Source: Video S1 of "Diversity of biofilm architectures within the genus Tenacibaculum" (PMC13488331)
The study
Tenacibaculum are rod-shaped marine bacteria without flagella that move by gliding; some species cause the fish disease tenacibaculosis. The authors compare 40 strains (19 T. maritimum, 21 from other species; clinical and environmental) as free-cell liquid cultures, macro-colonies on agar and submerged biofilms.

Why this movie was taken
It records the macro-colony model. A 3 µl drop of 48-h liquid culture was spotted at the centre of each well of 12-well plates holding 2 ml clarified marine agar, then kept still at 28°C in an automated imager taking one picture per hour for 7 days. No stain or fluorescent marker is described for this assay. The view is a grid of wells, 15 across by 8 down. White labels are strain codes: TM plus a number is T. maritimum, other T codes are other species. Wells sharing a label are biological replicates (2-3 per strain); unlabelled wells were excluded from analysis. There is no printed clock or scale bar; the file has 165 frames.

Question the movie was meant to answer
How does each strain's macro-colony develop over a week on agar, and how do strains compare in growth, size and appearance?

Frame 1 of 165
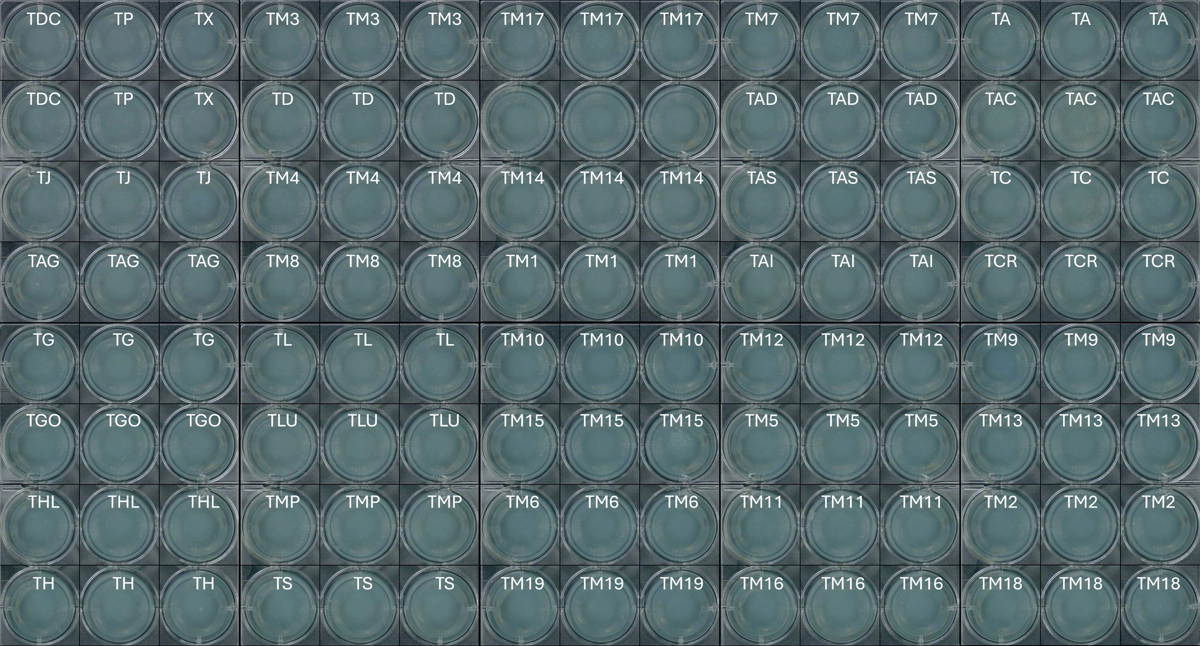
Each well holds a small founding population of Tenacibaculum: non-flagellated marine rods spotted from a 3 µl drop of 48-h culture onto the middle of a nutrient agar surface. From here a macro-colony can grow in two ways. Cells divide, fed by nutrients and water from the agar below and oxygen from the air above, which thickens the colony. Cells at the rim can also move outward by gliding; in related Bacteroidota such as Flavobacterium johnsoniae, this relies on surface adhesins carried along the cell body by a motor linked to the type IX secretion system. Secreted matrix probably holds the cells together and shapes the colony, so strains could differ in lag, division rate, spreading, matrix and pigment. The movie compares these outcomes across T. maritimum and other species, with replicate wells showing how reproducible each strain is.

No strain has yet built a visible colony: well centres look as clear as the surrounding agar, and T. maritimum wells cannot be told from the others. Without a stain, cells show only by scattering or absorbing light, so the inoculum is probably too thin to detect. The cells may be adapting from aged liquid culture to a fresh surface, or already dividing below visibility; this frame cannot separate the two.

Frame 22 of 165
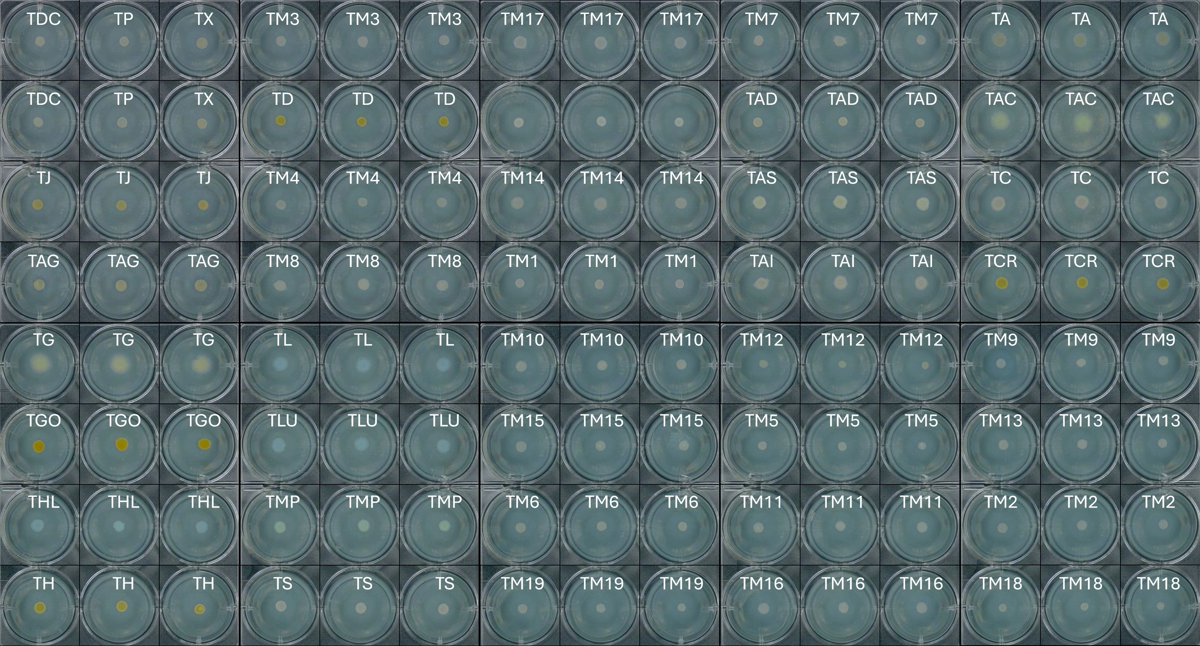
The founder populations have left any lag and built macro-colonies in every well. Faint spots emerge in nearly all wells between about 2 and 7 h, T. maritimum included, so this view shows little strain difference in lag. Drying of the drop may add to the earliest signal, and the spots were not shown to hold equal cell numbers. TGO and TAS then pull ahead and are the densest by about 10 h, through faster division, denser starting spots or early pigment.

Strains now diverge in two ways. TGO, TCR, TD, TH and TJ stay compact while their colour deepens steadily, as pigmented cells accumulate and perhaps make more pigment each, probably carotenoids such as zeaxanthin, found in related Flavobacteriaceae (PMC13377669). TG and TAC instead spread as soft-edged films and have about doubled the diameter of their first visible spots. That thin, diffuse rim fits cells gliding outward faster than division thickens the colony, although a wetter surface could help.

T. maritimum strains form pale, mostly compact discs, suggesting little net spreading so far, although one TM7 replicate is already lopsided. Replicates mostly agree, pointing to strain-level traits.

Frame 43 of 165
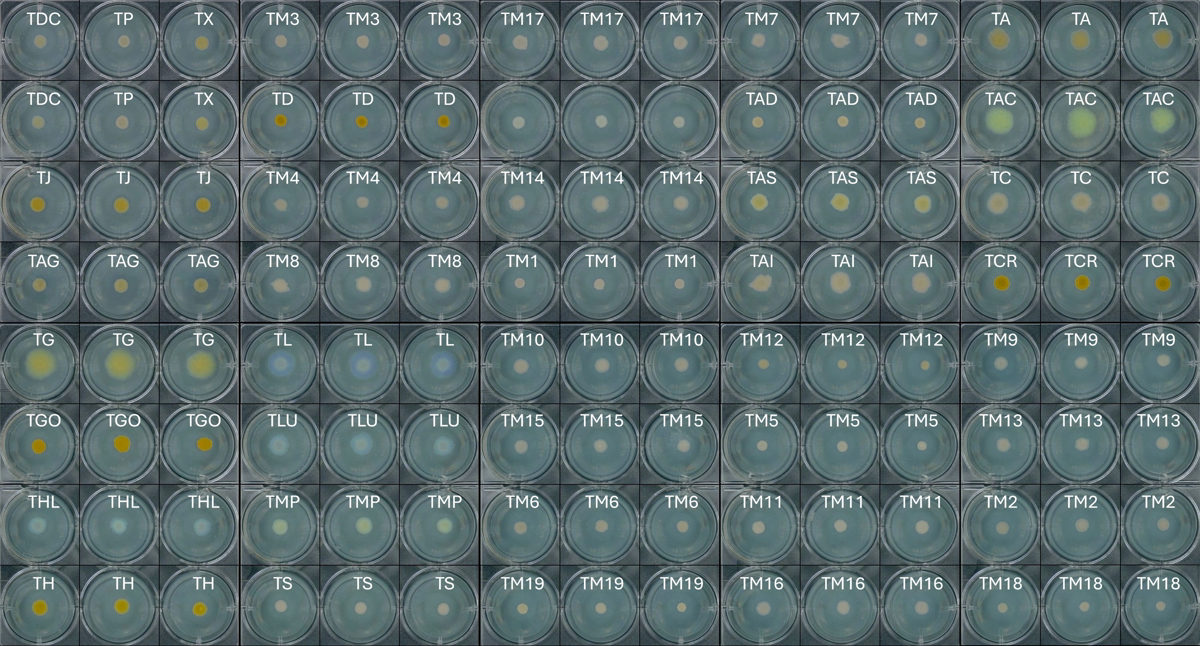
Growth and outward spreading now run together: the colonies keep thickening while several strains push their rims outward. In TG and TAC, the thin films seen at about 21 h fill in and become strongly pigmented by about 42 h. Cells that probably glided out first are thus dividing behind the front, where fresh agar still supplies nutrients. TL spreads just as fast, nearly doubling its diameter, but as a thin, unpigmented film. Its bluish cast, which covered the whole young colony, now sits in a ring around a whiter centre, so cell density, packing or matrix probably differs between older and newer ground; TLU and THL follow more slowly. TC and TAI widen by roughly 40-50%. The lobed rim of one TAI well suggests that some groups of edge cells advance faster than others, or that the drop or surface was uneven.

TCR, TD and TGO mainly deepen in pigment, while TAS now gains pigment too. TAG does something different: the agar around it turns darker and clearer, so its cells probably release something that diffuses outward and dissolves or digests the medium.

T. maritimum colonies become denser and about a quarter wider but stay small. The lopsided TM7 colony keeps its shape and one TM8 replicate now has two pointed outgrowths, so limited spreading is possible.

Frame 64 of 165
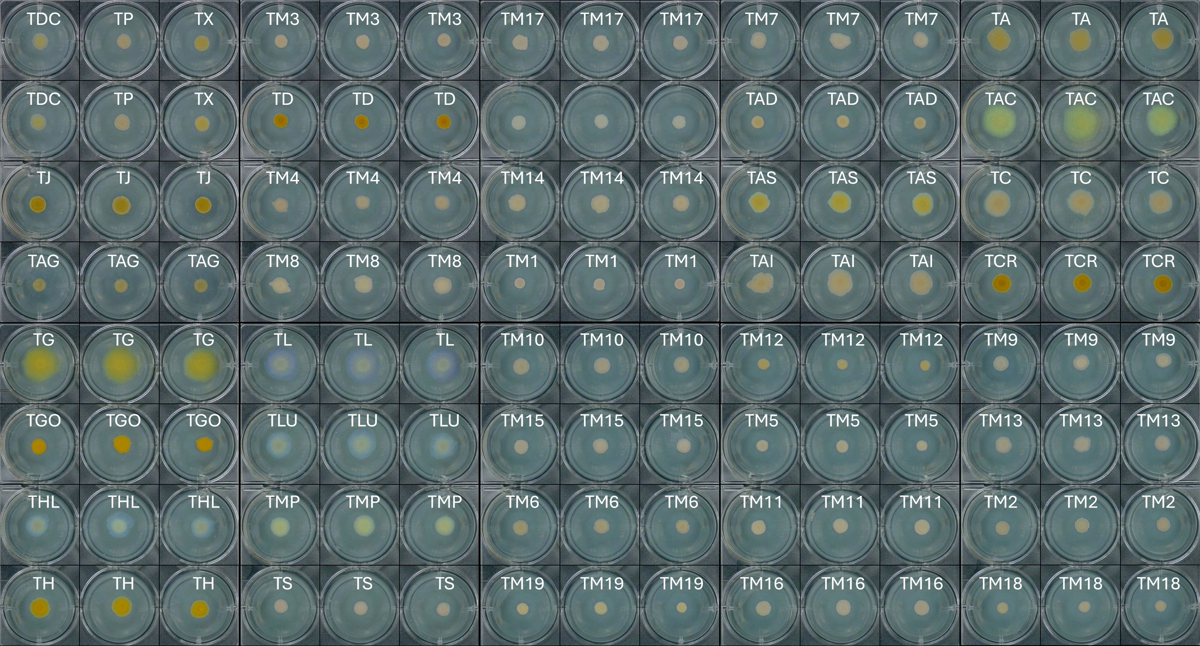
Colonies of nearly every kind are still widening. By about 63 h, TG, TAC and TL have extended their soft rims further, and the compact strains move outward as well: over the last 21 h TH gains about a third in diameter, TCR and TMP about a fifth, TD and the typical T. maritimum colony about 15%. TGO is the clear exception among the compact strains, having almost stopped. Cells at these edges must therefore still find nutrients, so the strains differ mainly in how far they have already spread. TAC reaches furthest in the replicate with the broad diffuse fringe, so local moisture or drop placement may affect it.

TL and TLU expand as thin halos around a distinct centre, and TL's bluish ring has moved outward with its front. Light scattering by thin, perhaps ordered cell layers explains this better than a stable pigment; iridescent gliding strains are known within Tenacibaculum itself (PMC12521978), but this view cannot test cell order. TD, TCR and TJ show a darker interior inside a lighter or distinct margin, probably reflecting older, denser, pigment-rich cells.

TAG has stopped widening, yet the cleared zone in its agar spreads and a similar zone begins around TJ. Whatever these cells release therefore travels well beyond the colony. The TM7 and TM8 outgrowths enlarge with their colonies without becoming broad films.

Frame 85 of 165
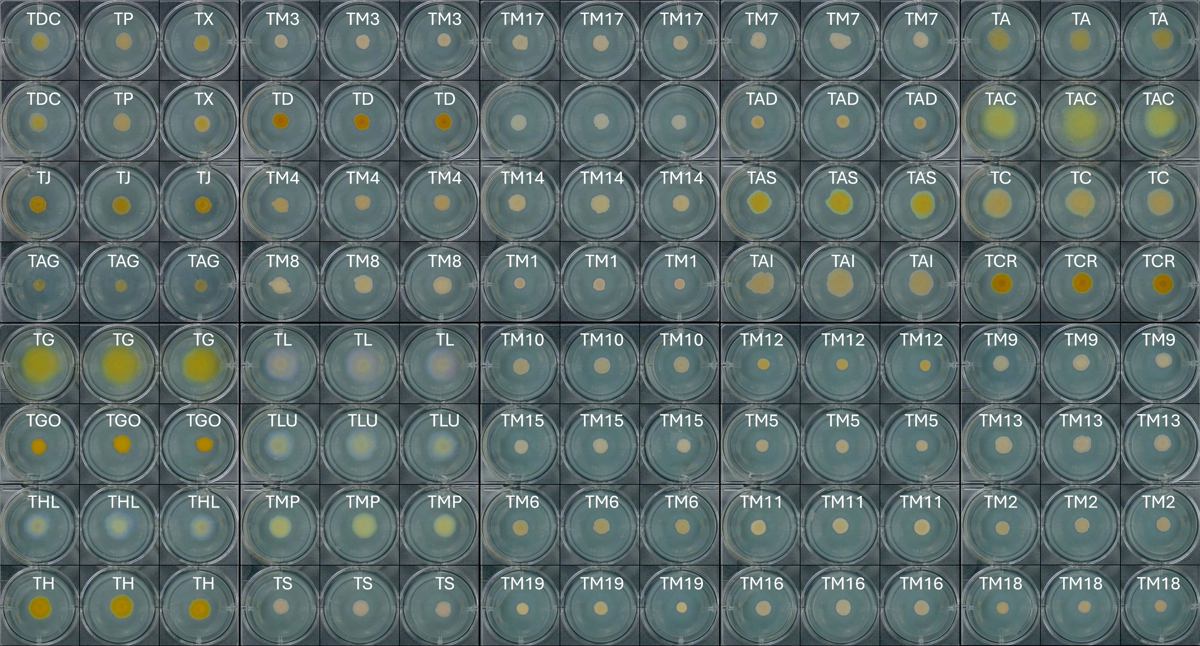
The strains now separate by whether their edges keep moving. From about 63 to 84 h, T. maritimum colonies slow sharply: the typical colony gains only about 4% in diameter, although TM13 and a few others still creep outward. This fits cohesive, weakly spreading colonies, though cell turnover inside would be invisible. TGO is static.

Many other strains keep advancing. TH and TMP widen by about a fifth, TD and TCR by about 15%, TC and TAS by about 10%. TG still pushes its outer limit out while its soft rim fills in, and TAC's fringe becomes more evenly pigmented, so division behind the front is probably catching up with earlier gliding. TL, TLU and THL become denser and whiter inside as their halos creep outward. TL's bluish cast fades where its film thickens, which again favours scattering by thin cell layers over a stable pigment.

TAS develops a brighter margin around a darker interior and TH similar zoning, probably active edge cells surrounding older, crowded, less oxygenated ones. TA and TAG start to dull from about 70 h, perhaps from starvation, lysis or pigment change. TAG's cleared zone deepens and now nears the well margin, so part of its fading could come from the clearer agar beneath it. TJ's clearing strengthens in the same way, while neighbouring strains on the same plate show almost none.

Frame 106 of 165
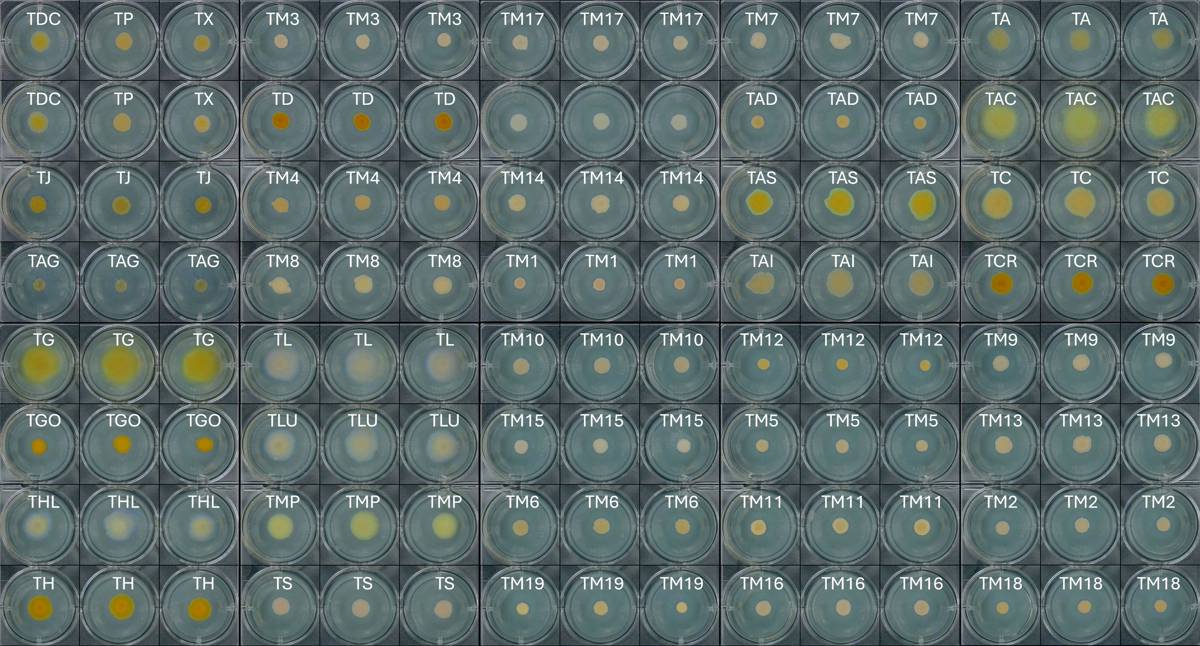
T. maritimum and several other strains have entered a slow maturation phase: by about 105 h, their cells change the colony interior more than its outline. TG's interior shifts to a deeper, more orange tone while its soft rim barely advances, probably because settled cells accumulate pigment or crowd more densely as gliding and division slow. TAC hardly changes, so its earlier spreading has nearly stopped.

TMP, TLU and THL are the clearest exceptions, each widening by about 15% since 84 h. The TLU and THL halos creep outward as their interiors turn whiter and more opaque, and TL keeps only a faint bluish edge. The cast persisting where cells are newest and thinnest adds support for light scattering by thin layers, though cell order remains untested. TMP spreads as an evenly pigmented disc, so sustained advance does not require a thin pale film.

TH, TD and TAS still widen by about a tenth, TAS with a more orange interior inside its bright margin, consistent with active edge growth around ageing cells. TDC, pale until about 63 h, is turning strongly pigmented from the centre. The clearing around TAG and TJ reaches towards the well margins while both colonies stay put. T. maritimum colonies keep their size, including the TM7 and TM8 outgrowths, so their net expansion has effectively stopped, whether from limited nutrients or poor spreading.

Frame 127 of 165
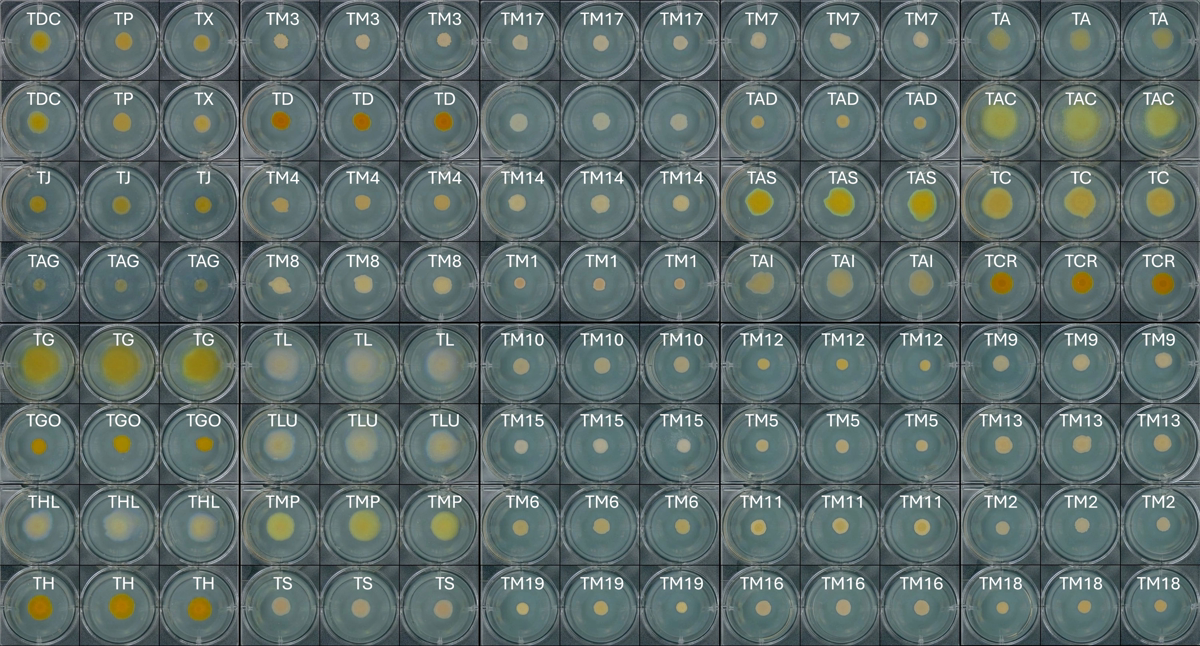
Most colonies keep maturing from the inside out, while a few still advance: by about 126 h, TG's dense pigmented zone broadens gradually into its soft rim while the outer limit barely moves. The thin periphery is therefore still gaining cells or pigment, probably through slow division on nutrients left near the edge, even though net gliding outward has almost stopped.

TMP and THL are still claiming ground, each about a tenth wider than at 105 h, and TMP's pigment deepens as it spreads. In THL and TLU the opaque centres widen and take on a warmer tint, while the bluish cast retreats to the margin, most clearly in THL. This again fits scattering by thin cell layers being masked as the film thickens, although late pigment production could contribute. TDC joins these late movers: its dense pigmented zone expands by about a tenth, so pigment production or accumulation spreads outward through cells already in place.

TAS creeps outward slightly, while TAC, TH and TCR barely change. TA and TAG stay dull and TAI looks more translucent than at 84 h. T. maritimum colonies keep their size and shape across replicates, so their early arrest looks like a stable outcome on this agar. Constant outlines cannot show whether their cells are dormant, dying or turning over.

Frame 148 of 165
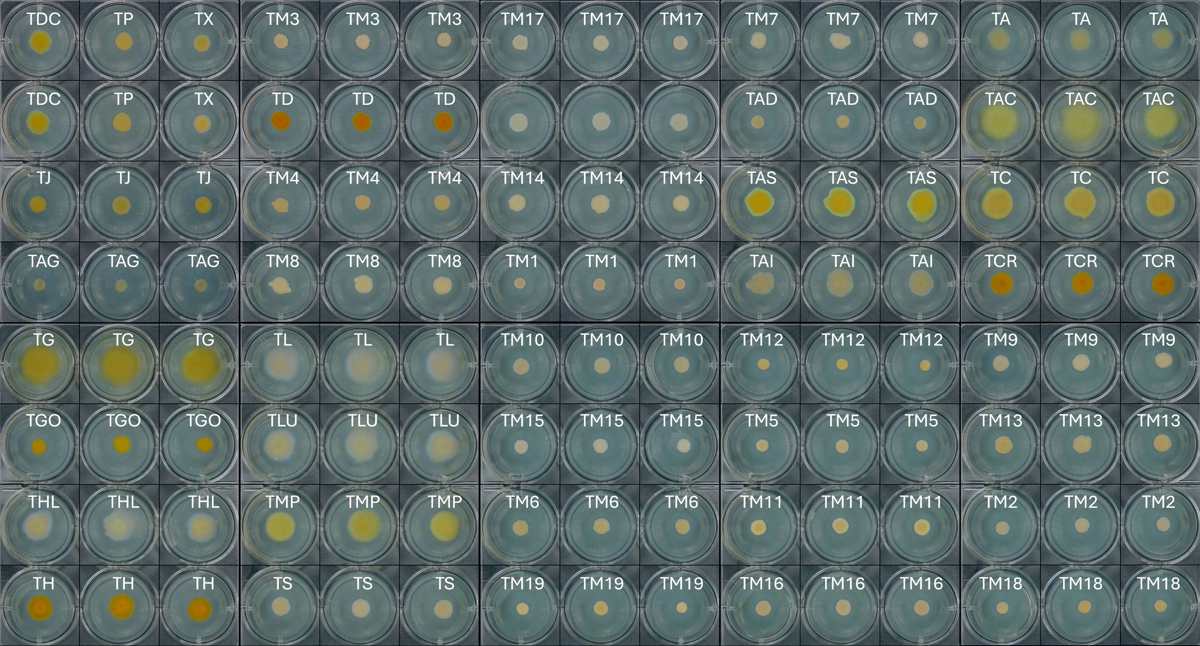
The colonies are close to a steady state: by about 147 h, almost every strain keeps the outline it had at 126 h, so net growth and gliding are now nearly balanced by exhaustion, crowding or cell loss.

TMP and TDC remain the most active. TMP still edges outward and deepens its pigment, while TDC's pigmented zone fills more of a colony whose outer limit moves little. TDC is thus probably adding pigment, or packing cells more densely, in ground already held. TG's pigmented zone has almost stopped broadening and its interior is only slightly duller; ageing cells, denser packing, some lysis or drying agar could all contribute. TL, TLU and THL become slightly creamier as their bluish margins fade further, without clear new spreading.

TAS keeps its bright margin around a darker interior while its edge creeps only a few percent, so the zoning is maintained even as expansion nears its end. T. maritimum colonies remain small and stable, including the TM7 and TM8 outgrowths.

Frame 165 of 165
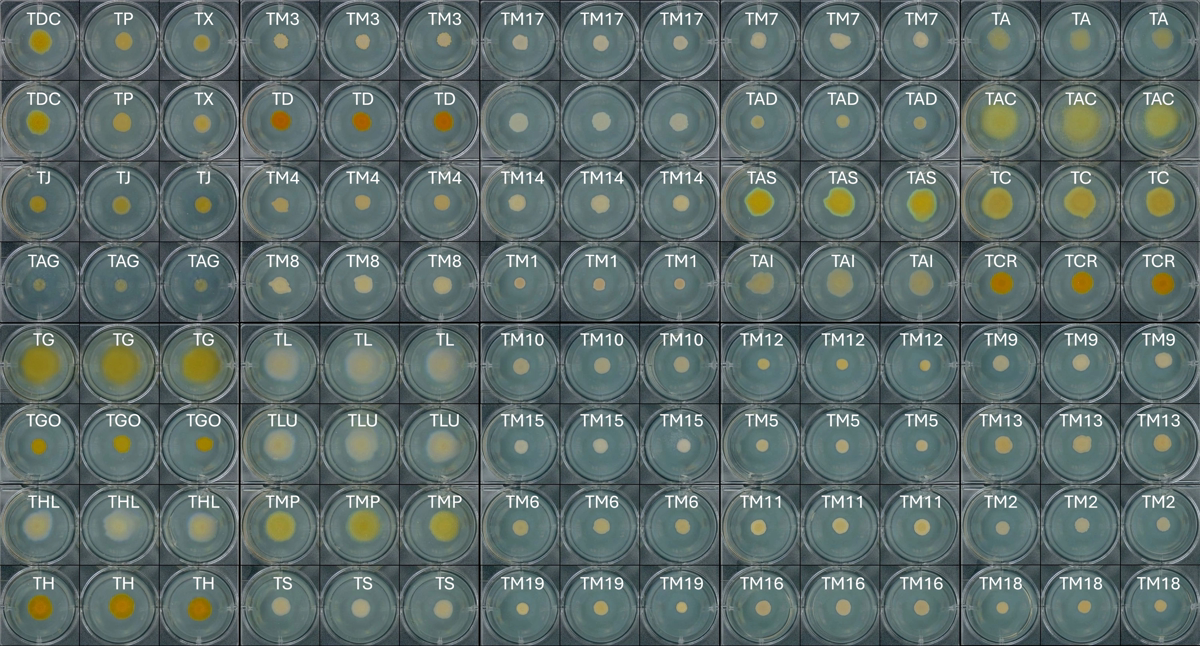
The macro-colonies have reached a plateau: from about 147 to 164 h, almost no strain extends its rim, and pigment and opacity stay nearly constant. Only TDC's pigmented zone still fills outward slightly, while TMP, which was widening until about 147 h, has all but stopped. Division and gliding may have stopped, or new cells may only be replacing those lost.

The week thus ends with stable strain types: wide, soft-edged pigmented films (TG, TAC), pale zoned films (TL, TLU, THL), broad pigmented discs (TC, TMP), zoned pigmented colonies (TAS, TH), compact pigmented colonies (TD, TCR, TGO), and small, pale *T. maritimum* discs. TAG and TJ end as small colonies in visibly cleared agar. Replicates largely agree, supporting strain-level control, although the TM7 and TM8 outgrowths remain exceptions.

TG, more than twice as wide as a typical *T. maritimum* colony, occupied far more of the same agar volume, so exhaustion of the whole well is a weaker explanation for the latter's early arrest. Nor need *T. maritimum* lack the motor: the genome of its type strain encodes the gliding machinery, and its cells adhere very strongly to agar (PMC5561996). Tight adhesion or cohesion, local waste or different nutrient needs are likelier, but colony thickness and viability were not measured here.

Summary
Each macro-colony grows from a drop of gliding rods that divide on nutrients from the agar and oxygen from the air, while rim cells may move outward. No colony is detectable at the start; faint spots emerge in nearly every well between about 2 and 7 h, and TGO and TAS are the densest by 10 h. TG, TAC and, after 21 h, TL spread fastest as thin, soft-edged films that then fill in, while TD, TCR and TGO stay more compact and build up pigment, probably carotenoid. Nearly all strains still widen until about 63 h. *T. maritimum* colonies then slow sharply, gaining only about 4% in diameter from 63 to 84 h, and stop by about 84–94 h as small, pale discs. TH, TD and TAS keep widening beyond 84 h, as do TLU, THL and TMP; TMP is among the last to stop, still edging outward until about 147 h. From about 24–42 h onward TAG, and later TJ, clear the agar around them. By 147–164 h most colonies are at a plateau, though whether their cells are dormant, dying or turning over is invisible.

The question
The movie clearly answers the question for visible form and partly for growth. Strains diverge early (frames 22–43) and reach lasting types by frames 127–165: broad pigmented films (TG, TAC), pale halos (TL, TLU, THL), broad pigmented discs (TC, TMP), zoned pigmented colonies (TAS, TH), compact pigmented colonies (TD, TCR, TGO) and small, pale *T. maritimum* discs. *T. maritimum* is the more uniform group, ending less than half as wide as TG, whereas other species range from small (TAD, TAG) to wide. Replicates mostly agree, except for uneven TAC reach and single TM7, TM8 and TAI wells with outgrowths. Area and colour do not give cell number, thickness or viability, and gliding itself is unresolved. Unmatched starting densities also limit comparison of lag.

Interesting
1. TAG and TJ make the agar around them darker and clearer, in every replicate, and the zone spreads to the well margin long after TAG stops widening; same-plate neighbours show almost none. The change is clear, its cause uncertain: a secreted enzyme digesting agar or residual medium particles, or a pH change. Agar digestion is known in other Flavobacteriaceae (PMC10163077), but three recently described *Tenacibaculum* species do not hydrolyse agar although they digest casein (PMC12281758). TAG also dulls from about 70 h, as does TA, while TAI grows more translucent after 84 h. Iodine staining, pH indicators, live/dead staining and viable counts would separate agar loss, lysis and pigment loss.

2. TL, TLU and THL are bluish all over while young; the cast then moves outward with the thin front and whitens behind it, whereas TAS keeps a bright greenish margin to 164 h. Ordered cells may scatter light, as in iridescent *Tenacibaculum* isolates (PMC12521978). Confidence is moderate for scattering, low for ordering. Angle-dependent imaging and electron microscopy would test both, with gliding mutants as a comparison.

3. Pigment timing differs: TDC is pale at 42 h but strongly yellow by 126–164 h, TMP deepens mainly after 84 h, and TD shifts toward deep orange. Late pigment could protect starved cells from oxidative stress. The timing is clear, the function a guess. Pigment extracted per cell over time, and survival of pigment mutants, would test it.

